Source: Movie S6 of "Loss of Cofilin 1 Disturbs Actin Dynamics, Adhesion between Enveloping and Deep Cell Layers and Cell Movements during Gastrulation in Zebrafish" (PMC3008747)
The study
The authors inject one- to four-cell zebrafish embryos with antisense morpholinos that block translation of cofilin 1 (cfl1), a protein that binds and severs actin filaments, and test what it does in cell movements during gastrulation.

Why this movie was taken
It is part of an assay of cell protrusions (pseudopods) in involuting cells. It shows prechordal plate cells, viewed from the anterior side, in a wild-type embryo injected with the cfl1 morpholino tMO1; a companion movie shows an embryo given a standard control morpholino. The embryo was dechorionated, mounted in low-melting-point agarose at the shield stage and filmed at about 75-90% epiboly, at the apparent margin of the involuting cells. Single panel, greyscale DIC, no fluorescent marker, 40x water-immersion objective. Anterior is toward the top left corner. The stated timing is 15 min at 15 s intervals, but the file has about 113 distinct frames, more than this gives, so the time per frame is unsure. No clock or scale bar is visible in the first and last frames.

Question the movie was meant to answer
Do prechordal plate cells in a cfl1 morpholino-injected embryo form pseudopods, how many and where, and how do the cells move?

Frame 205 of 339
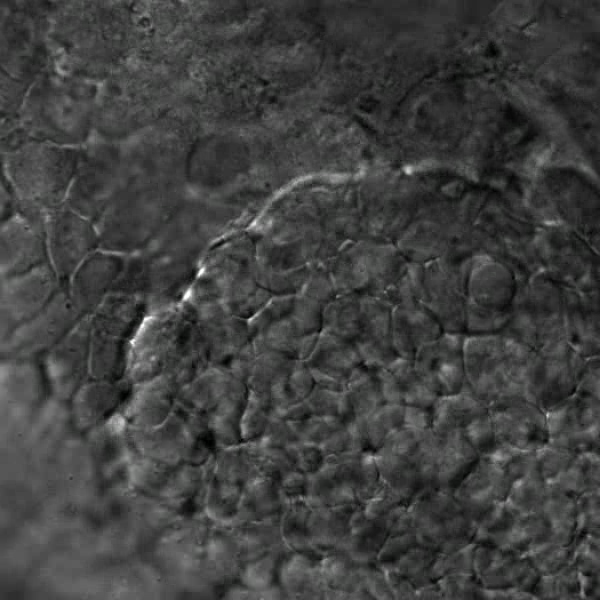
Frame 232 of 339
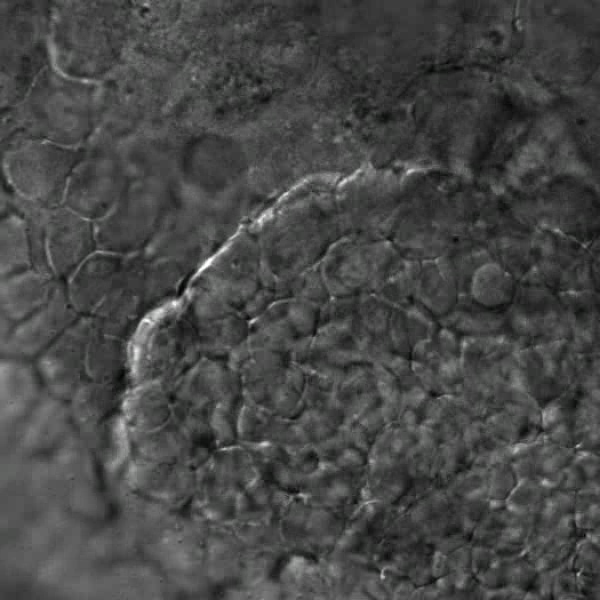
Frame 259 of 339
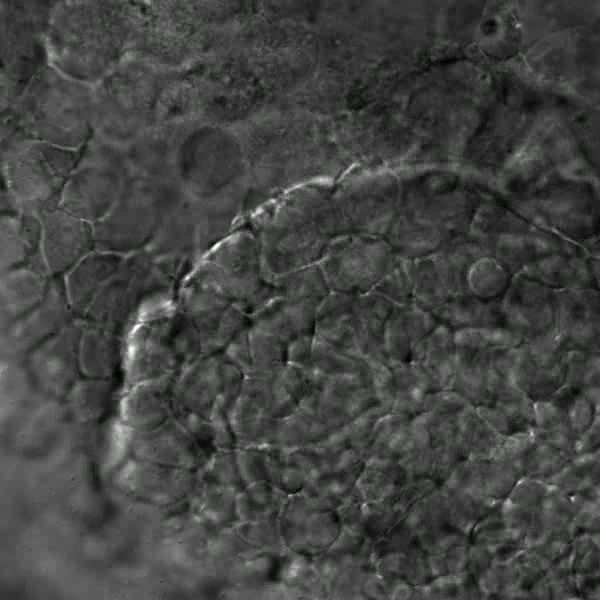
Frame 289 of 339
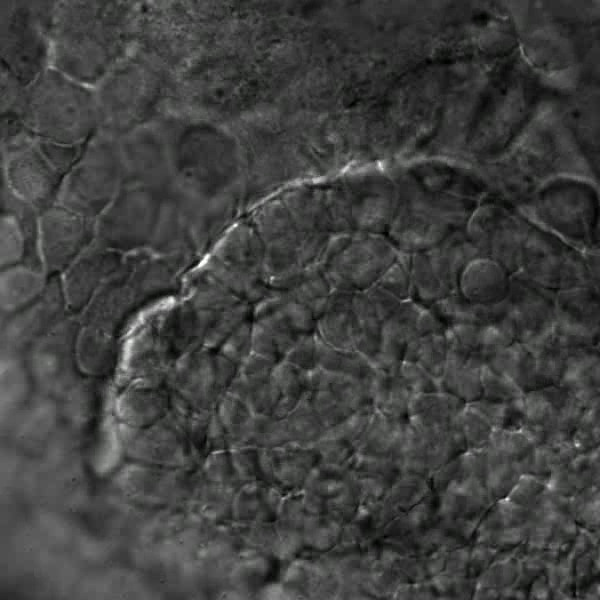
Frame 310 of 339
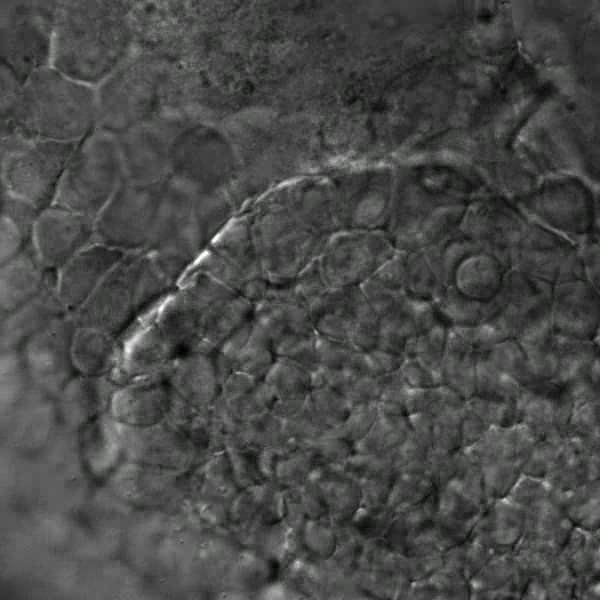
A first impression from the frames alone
One front cell swells and flattens repeatedly at near-regular spacing. As recorded in the notes, a smooth pale front rises beyond an older inner line and sinks back, with peaks near frames 208, 232, 253, 277, 295 and 319. Interior and outside cells do not shift in this rhythm, so drift is a poor explanation. Known biology: blebs expand when membrane leaves the cortex and retract as actin and myosin return, and prechordal plate cells can bleb. Inference: this cell may have a local contractile oscillator, perhaps slowed or made regular by poor actin turnover. The regularity in a single cell is not explained by the background. The movie does not show that the morpholino causes it, and true seconds per image are unknown.

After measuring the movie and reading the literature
One front cell bulges repeatedly, nearly evenly timed
At the leading edge of a migrating zebrafish tissue, one cell pushed out and withdrew a smooth bulge seven times at nearly even intervals, and a cell in the control embryo did so at least four times.

Three things cannot be tested here: whether the bulges are blebs, whether an oscillator drives them, and whether cofilin loss matters. There is no membrane, actin or myosin marker, one embryo per group, and no trustworthy clock.

What is seen is clear. The prechordal plate is a group of cells that migrates together. At its front in this morphant, one cell repeatedly pushes out a smooth bulge and withdraws it. Its front peaks at file frames 181, 208, 232, 253, 277, 295 and 319; six are the reader's own. The interval is 7.67 ± 1.03 distinct images, with rises of 9-15 px. The same cell walls stay in view and an older line is sometimes left behind.

It is not camera movement. Detrended drift is under half a pixel and sharpness does not follow the front. Sharpness does repeat every five images, a compression cycle, but that is not this rhythm. Simulated noise rarely gives such regularity, although the cell was picked for looking regular.

The cell is not unique. Other front sites bulge repeatedly. They do not clearly share its period. Of four other tracked stretches only one was regular (intervals 8, 7, 8); the rest had gaps up to 14 images, partly because the tracker missed peaks visible by eye. One left-hand site correlates 0.50 with the target at a one-image lag, so weak tissue coupling remains possible. Cells starting and stopping at different times argue for separate cycles.

In the control prechordal plate movie, one cell peaks near 10, 28, 46 and 64, with 82 in half the rows measured, then becomes irregular. Repeated bulging therefore does not need the morpholino. I found none in two lateral-cell movies, but that test was coarse.

The best reading is ordinary blebbing recurring at one place. The nearest paper, PMC2994655, shows blebs in these leading cells and circulating blebs in isolated ones. What is left is the near-even repetition in one cell. Against it, rise and fall take similar times, and a lamellipodium cannot be excluded. A slower cycle after cofilin loss would fit impaired bleb retraction in tumour cells lacking cofilin-1 and ADF (PMC8253594). The 7.7 against 6 image comparison is one cell each, and the stated 15 s for 15 min fits neither file.

The source paper counts pseudopods and names bleb-like structures only in transplanted cells; Figs 10 and 11 and the passages read show no timing. This is a new example of a known behaviour. Membrane and actin markers with a verified clock, tracking every front cell in several embryos, would decide the rest.

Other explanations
Alternatives to a bleb (with the 75% above, these sum to 100%):
1. Actin-driven lamellipodium cycling: 13%. Not separable in DIC; the smooth front and inner line are against it.
2. Tissue-wide or yolk-driven pulsation: 10%. For: during overlap C correlates 0.50 with the target at lag -1, and B 0.28 at lag +1 (trough -0.50 at -3), so weak coupling is not excluded. Against: interior drift has no matching rhythm; B is quieter (1.7 px) after 265 while the target continues (3.8 px); C cycles at 34-103 when the target's stretch looks unrhythmic, by eye only.
3. Drift, focus or compression: 2%. Sub-pixel drift, no focus correlation, compression period 5 images not 7.7.
Forms and causes, judged separately:
4. Bleb circling the cell, crossing focus once per turn: 20%. Angles 91-108 peak together at lag 0, with slight skew at 91 (0.69 at +1, 0.45 at -1). Movement in depth is unseen.
5. Cofilin-loss-specific oscillator: 5%. The control cell is against it.
6. Regularity by chance selection: 20%. Surrogates are against it for this cell, but the cell was chosen for regularity and most other tracked stretches were not regular.

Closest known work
Nearest: PMC2994655 (opened, passages). Same cell type: wild-type prechordal plate leading cells bleb, isolated ones show circus movements, weaker membrane-cortex attachment gives larger and more frequent blebs. Left as new: seven near-even repeats at one site of one cell in the embryo; a search for 'oscillat' and 'periodic' there had no match.
PMC5010735 (opened, passages): single mesendoderm cells use blebs and actin-rich protrusions; no fixed rhythm in what I read.
PMC2565064 (opened, passages): similar DIC approach, counts bleb-like processes; no timing in what I read.
PMC8253594 (opened, passages): cofilin-1 and ADF are needed for bleb retraction in melanoma cells; not an embryo.
PMC8982894 (opened, passages): periodic contraction waves in mouse blastomeres, 80-150 s; other pulses 60-200 s.
PMC3989058 (opened, passages): bleb life cycle review.
PMC12273642 (opened, passages): blebs and surface fluctuations in zebrafish ingression; no period found.
PMC4632591 (abstract opening only): calls blebbing an oscillatory form of dynamics.

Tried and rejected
First edge tracker failed and was replaced. Drift, focus, tripled images and compression tested as causes and rejected. Tissue-wide pulsation tested and only partly rejected: C correlates 0.50 with the target. Sideways travel tested by angular lag, none clear. 'Only one cell bulges' rejected; 'all front cells share one period' not supported by the tracker. Not run: a uniform track of every front cell, S3 and S4 cell tracks, S7-S10.

